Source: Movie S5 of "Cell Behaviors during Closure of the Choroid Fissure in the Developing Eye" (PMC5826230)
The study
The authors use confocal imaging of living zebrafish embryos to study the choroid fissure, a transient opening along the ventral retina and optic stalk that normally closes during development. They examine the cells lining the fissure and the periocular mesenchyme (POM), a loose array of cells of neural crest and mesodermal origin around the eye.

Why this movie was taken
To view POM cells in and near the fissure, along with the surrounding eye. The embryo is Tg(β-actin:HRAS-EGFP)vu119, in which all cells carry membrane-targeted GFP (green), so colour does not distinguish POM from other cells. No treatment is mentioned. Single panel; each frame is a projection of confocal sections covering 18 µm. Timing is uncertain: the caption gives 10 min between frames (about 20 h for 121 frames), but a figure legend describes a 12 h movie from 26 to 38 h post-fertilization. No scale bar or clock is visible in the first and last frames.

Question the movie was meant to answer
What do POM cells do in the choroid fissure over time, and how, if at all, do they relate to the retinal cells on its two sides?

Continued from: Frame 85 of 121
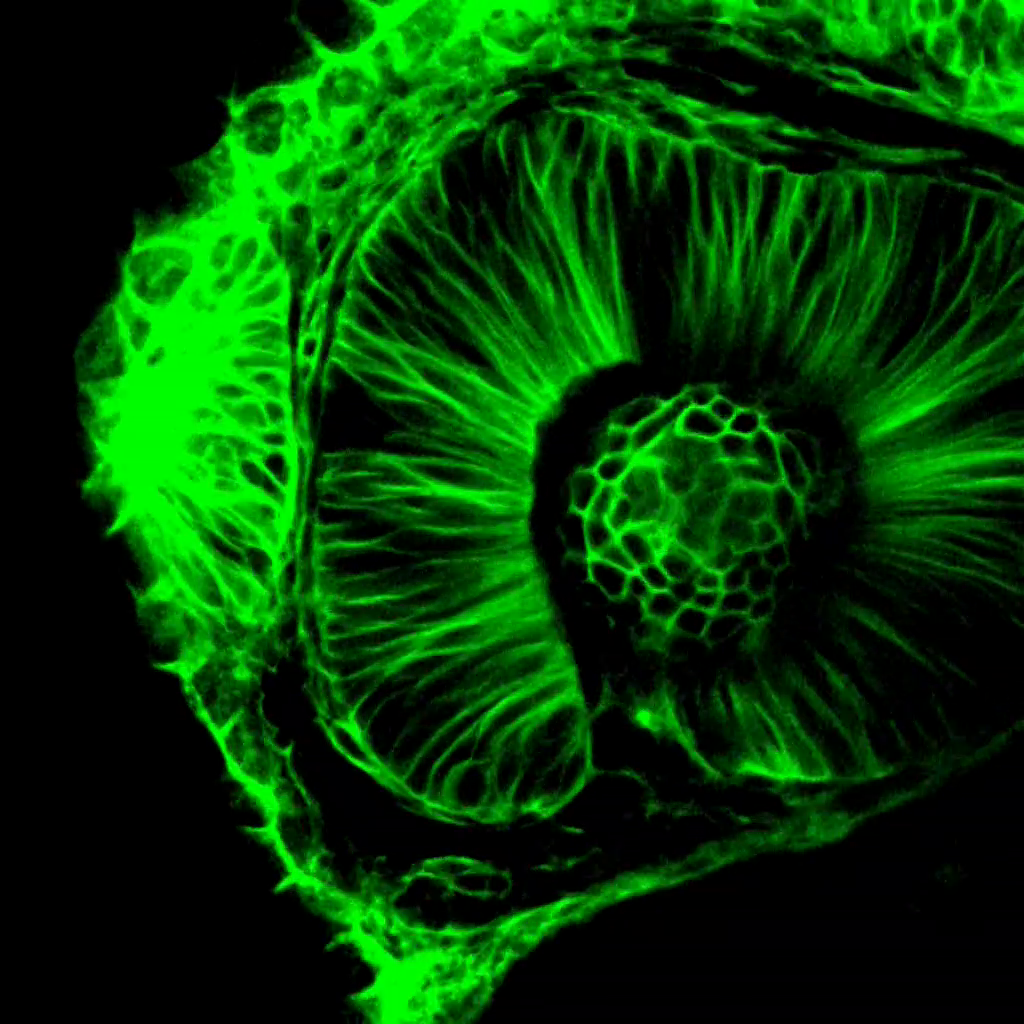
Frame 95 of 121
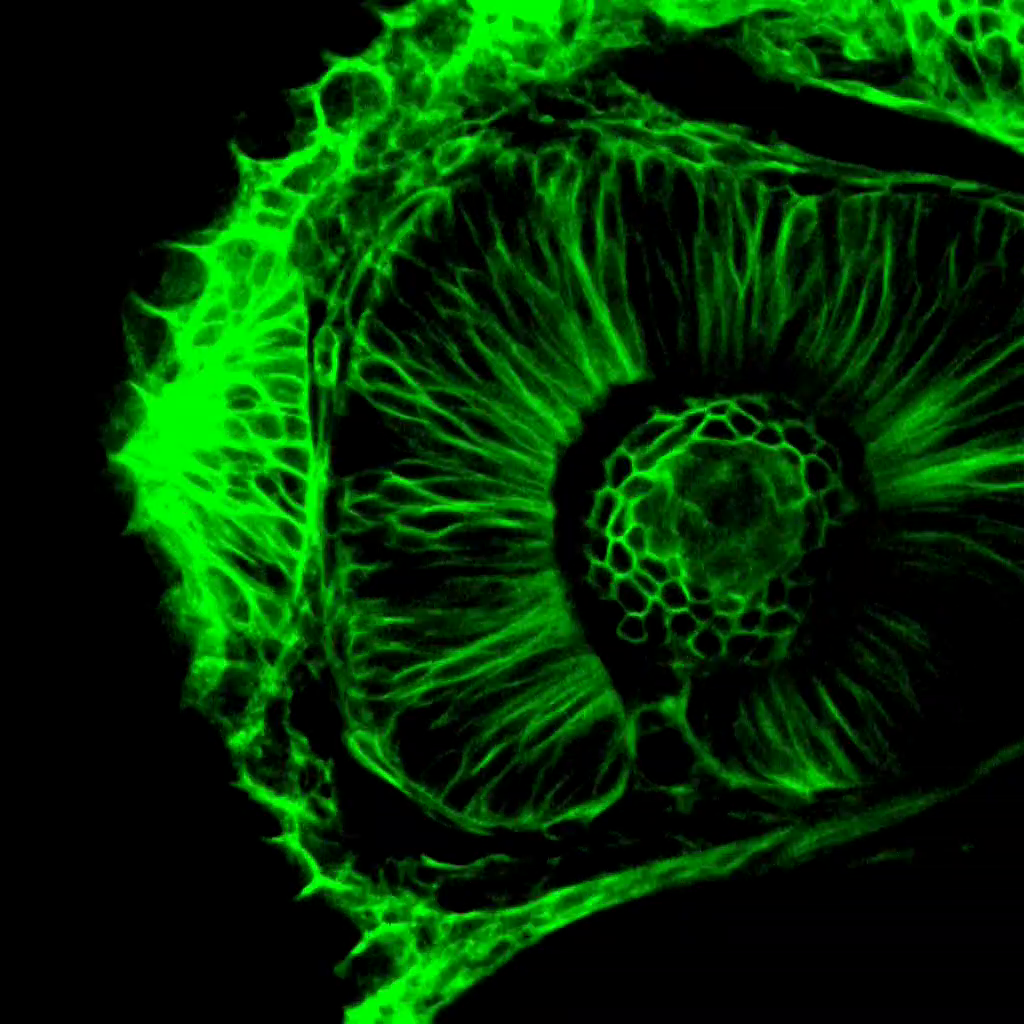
The fissure mesenchyme has gone from separate processes to a continuous bridge between the lips, and the gap has narrowed by nearly a fifth. A fine process from the columnar lip met the compact body beside the blunt lip about four frames in, forming an arch on the lens-facing side; the body then thinned into a sheet along the blunt lip, and a second strand rose from the arch's blunt-lip end toward the lens. Membrane now also spans the lower side, enclosing a rounded space. This could be POM spanning the gap, the wall of an early hyaloid vessel, or lip cells reaching over one. In other zebrafish eyes, flattened margin cells make first contact by extending over a hyaloid vessel segment (PMC7215994); the uniform membrane label cannot distinguish these. A sudden shift of the eye at the last frame exaggerates the final narrowing, and the lips have not fused.

The rounded cell in the columnar lip became two and then was gone, consistent with mitosis; the oval outlines beneath that lip rearranged and then partly left view at the shift. In the lens, the small-cell rim now surrounds a fainter, more uniform core, supporting epithelium around fibres.

The dense epithelium flanking the retina is probably olfactory placode, which makes the columnar lip the nasal one. An elongated cell or small vessel profile persists in the thin layer between placode and retina.

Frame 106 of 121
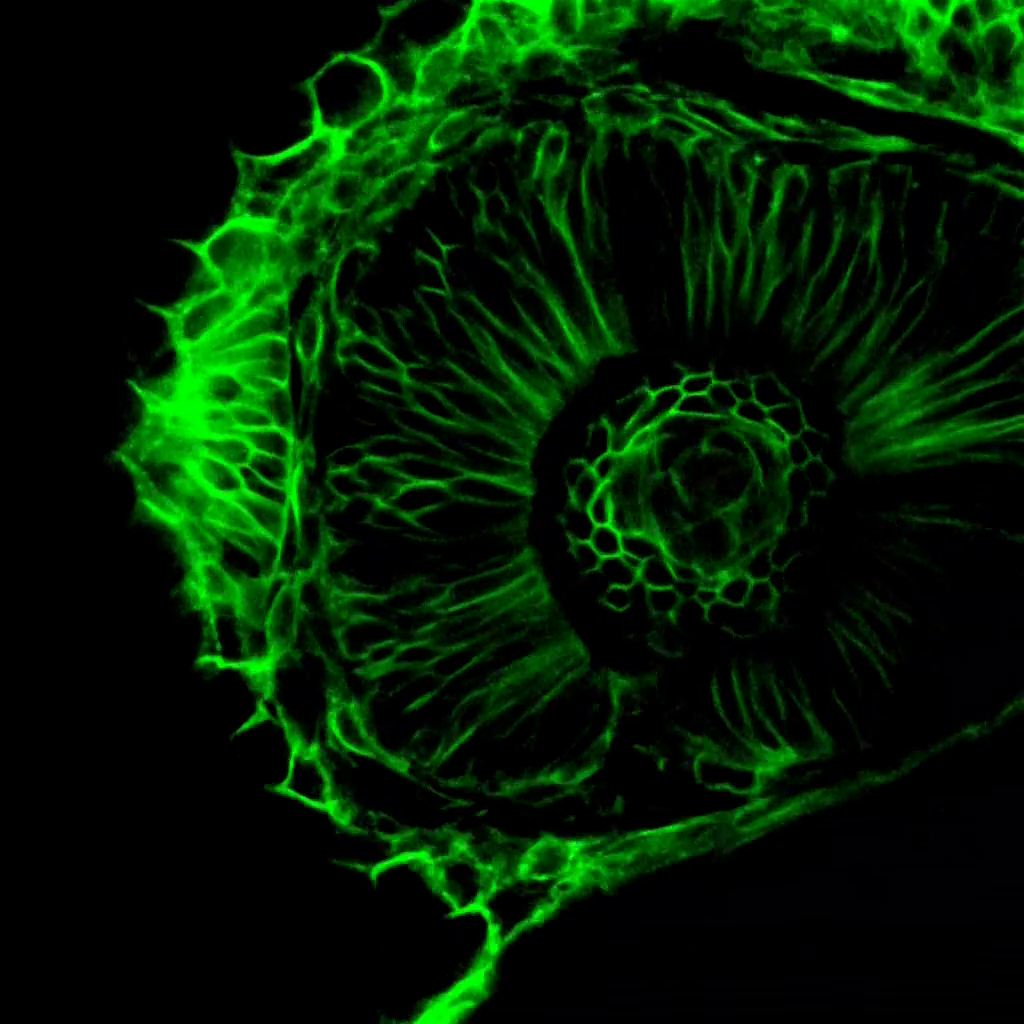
The mesenchymal bridge across the fissure has not led to fusion. For most of the interval the arch on the lens side persisted with the lips a constant distance apart, while the rounded space beneath it lost its lower border and a small membrane ring formed in the arch against the columnar lip. In the last few frames the arch gave way to a strand along the columnar lip and scattered fragments, with the lips still apart. POM cells may have retracted or moved on. However, the surface tissue, lens and retina all changed abruptly at the same time, so the eye probably shifted in depth, and neither the bridge's loss nor the wider gap can be read as real opening.

A rounded cell appeared near the outer surface of the columnar lip just before the shift, probably a mitosis. An angular outline now borders the lower edge of the blunt lip, either a POM cell pressed against it or a lip cell newly in the plane. The flattened cells beneath the columnar lip were stable until the shift. Larger spindle-shaped profiles now lie between placode and retina, probably POM or vessel.

The lens core shows curved, concentric membranes inside the small-cell rim, as expected of primary fibres wrapped in layers, supporting the epithelium-around-fibres reading.

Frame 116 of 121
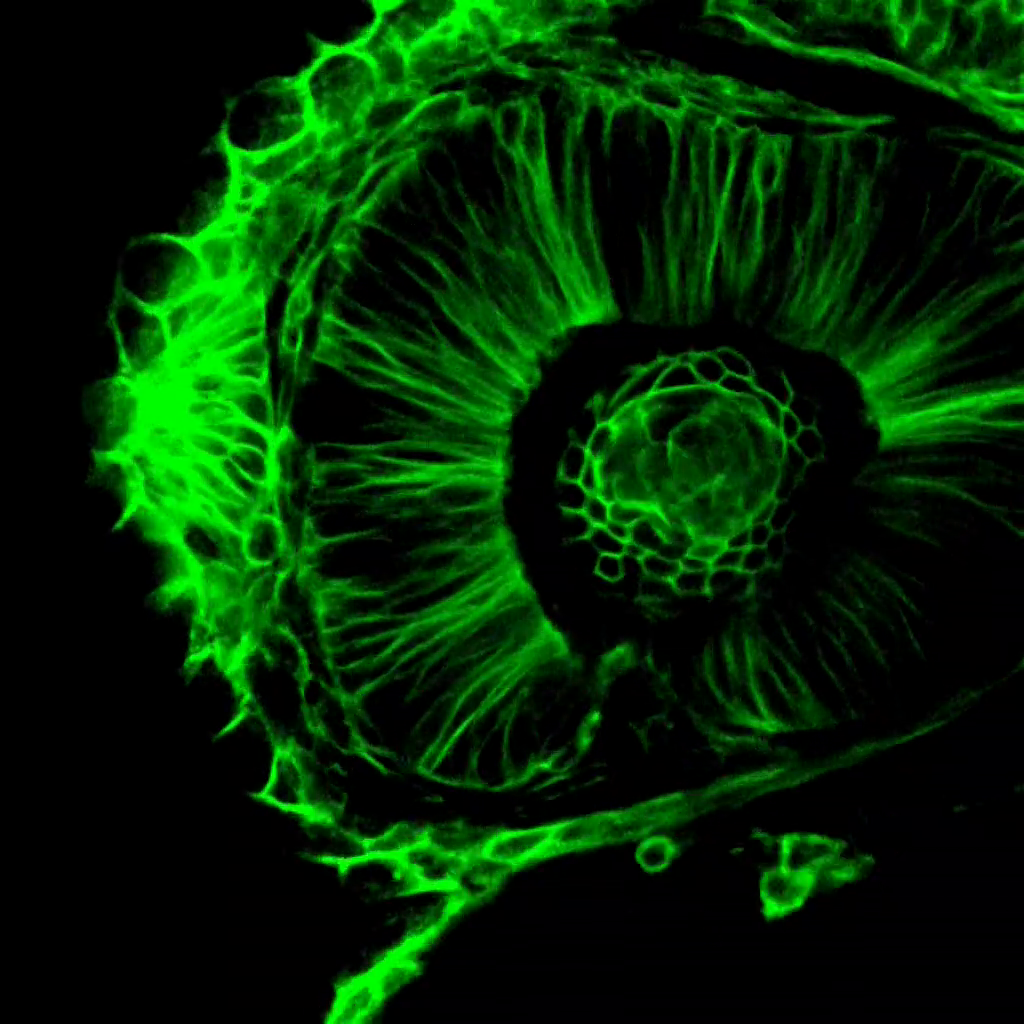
The fissure mesenchyme has re-formed its lens-side bridge and partly withdrawn it again, while the lips remain unfused. A compact body appeared at the inner corner of the columnar lip, then sent an arched strand across to the blunt lip. That strand shortened and broke up, leaving an elongated body lining the columnar lip and thin branches in the gap. This is probably a POM or early hyaloid vessel cell repeatedly probing between the margins, though a protruding lip cell is also possible. The return of an arch supports dynamic protrusion, though depth drift remains possible.

The outline by the blunt lip was soon gone, and the columnar lip shows an orderly fan again. Retinal cells elsewhere look straighter with few apical roundings, and the space around the lens is wider, consistent with vitreous growth or a different depth.

Loose rounded cells reappear below the surface tissue, more numerous than before, and change between frames. They are probably blood cells or macrophages over the yolk, where microglial precursors are known to spread before entering the head (PMC8651297), or shed cells.

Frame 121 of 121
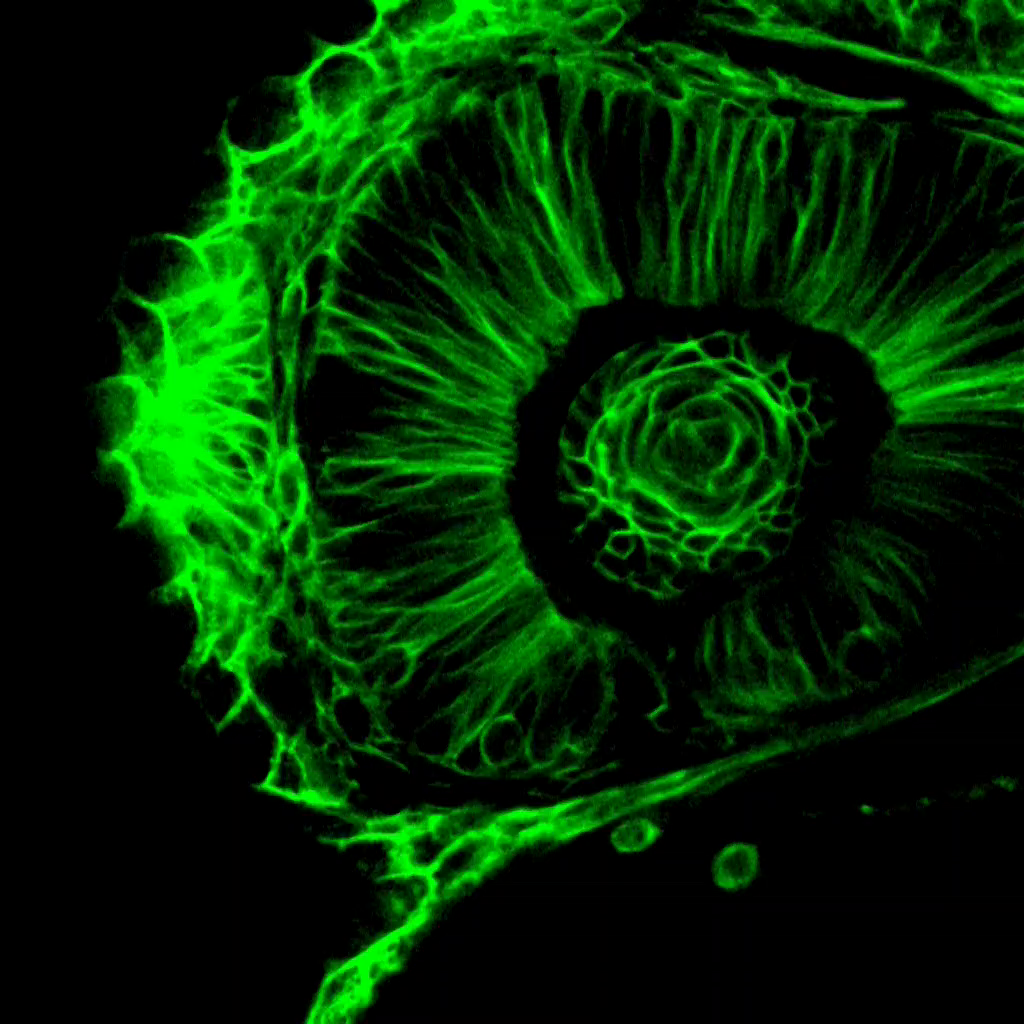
The fissure is still open as the movie ends, with mesenchyme between the lips but no fusion in this plane. The elongated body lining the columnar lip faded over the first few frames, while its arch thinned to a curved strand from that lip's inner corner, ending in a small hook short of the blunt lip. The columnar lip now bulges into the space the body occupied. POM or an early vessel cell has probably retracted or left the plane; the lens core's gradual change to concentric fibre membranes suggests depth drift contributes.

Rounded cells reappear in both lips, one near the columnar lip's outer surface and another briefly in the blunt lip, probably mitoses, so both margins apparently still proliferate. The loose clump below the surface tissue gave way to separate smooth, round cells, more consistent with mobile blood cells or macrophages than static debris.

Overall, mesenchyme repeatedly bridged and cleared the gap, suggesting dynamic, transient association with both margins; contact remains unproven.

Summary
The ventral retina forms two lips around the choroid fissure, and mesenchyme moves through the space between them. At 10 min per frame (the 12 h figure would shorten all times), the gap starts nearly empty. Irregular cells, probably POM, gather beside the blunt lip by about 2.5 h. Branched processes from both sides cross the fissure mouth by 5.7 h and form a mesh by 7 h. The mesh then breaks up and the gap is partly clear at 11.5 h. New processes appear soon afterwards, an arch joins the lips at about 14.7 h, and it encloses a rounded space by 15.7 h. That bridge is lost from view near 17.5 h, returns, and withdraws again. At 20 h one hooked strand leaves the columnar (probably nasal) lip and stops short of the blunt one. The gap narrows to less than half its frame 16 width by frame 94 without fusing, then looks wider after abrupt shifts in depth. Meanwhile, retinal cells round apically as if dividing, the lens separates from the retina, and tissue between retina and probable olfactory placode flattens into layers. Depth drift affects all these comparisons.

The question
The movie answers this partly. Mesenchymal cells enter the fissure, extend and retract processes, and repeatedly lie close to both retinal margins. Frame 35 shows processes reaching between the lips, frame 70 a mostly cleared gap, frame 95 a bridge touching both lips in projection, and frame 121 one remaining strand. The association therefore looks dynamic and transient. Identity is inferred from shape and position, because every cell carries the same label, and some late processes could come from the lip cells themselves. An 18 µm projection cannot prove contact, and drift could remove cells from view. The movie does not show whether these cells drive narrowing or are needed for closure, since nothing is perturbed and fusion is not seen.

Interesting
1. The frame 95 bridge encloses a rounded space, and a strand rises from it toward the lens. It could be an early hyaloid vessel, processes framing a gap, or margin cells reaching over a vessel, as reported when zebrafish fissure lips first meet at about 35 hpf (PMC7215994). On the 12 h reading the arch would form close to that age. Confidence is low. Imaging kdrl:mCherry with a POM reporter and an rx2 retinal reporter, or injected fluorescent dextran, would separate these.

2. Apical roundings are common early (frames 1 and 35) and sparser elsewhere in the later frames, yet rounded cells recur in the lips throughout (frames 58, 73, 85, 104 and 121). Progenitors may be leaving the cell cycle elsewhere while the margins keep dividing. Confidence is moderate for the divisions and low for the regional difference, given changing depth. Histone-labelled nuclei, phospho-histone H3 counts and an atoh7 reporter would test it.

3. The lens changes from radially converging cells to a small-cell rim around concentric membranes (frames 1, 70, 95 and 121). Fibres may be elongating and wrapping a core beneath epithelium. Confidence is moderate for that arrangement but low for its timing, because drift exposes different levels. Full-depth stacks, registered over time, with tracking of sparsely labelled lens cells would resolve this.

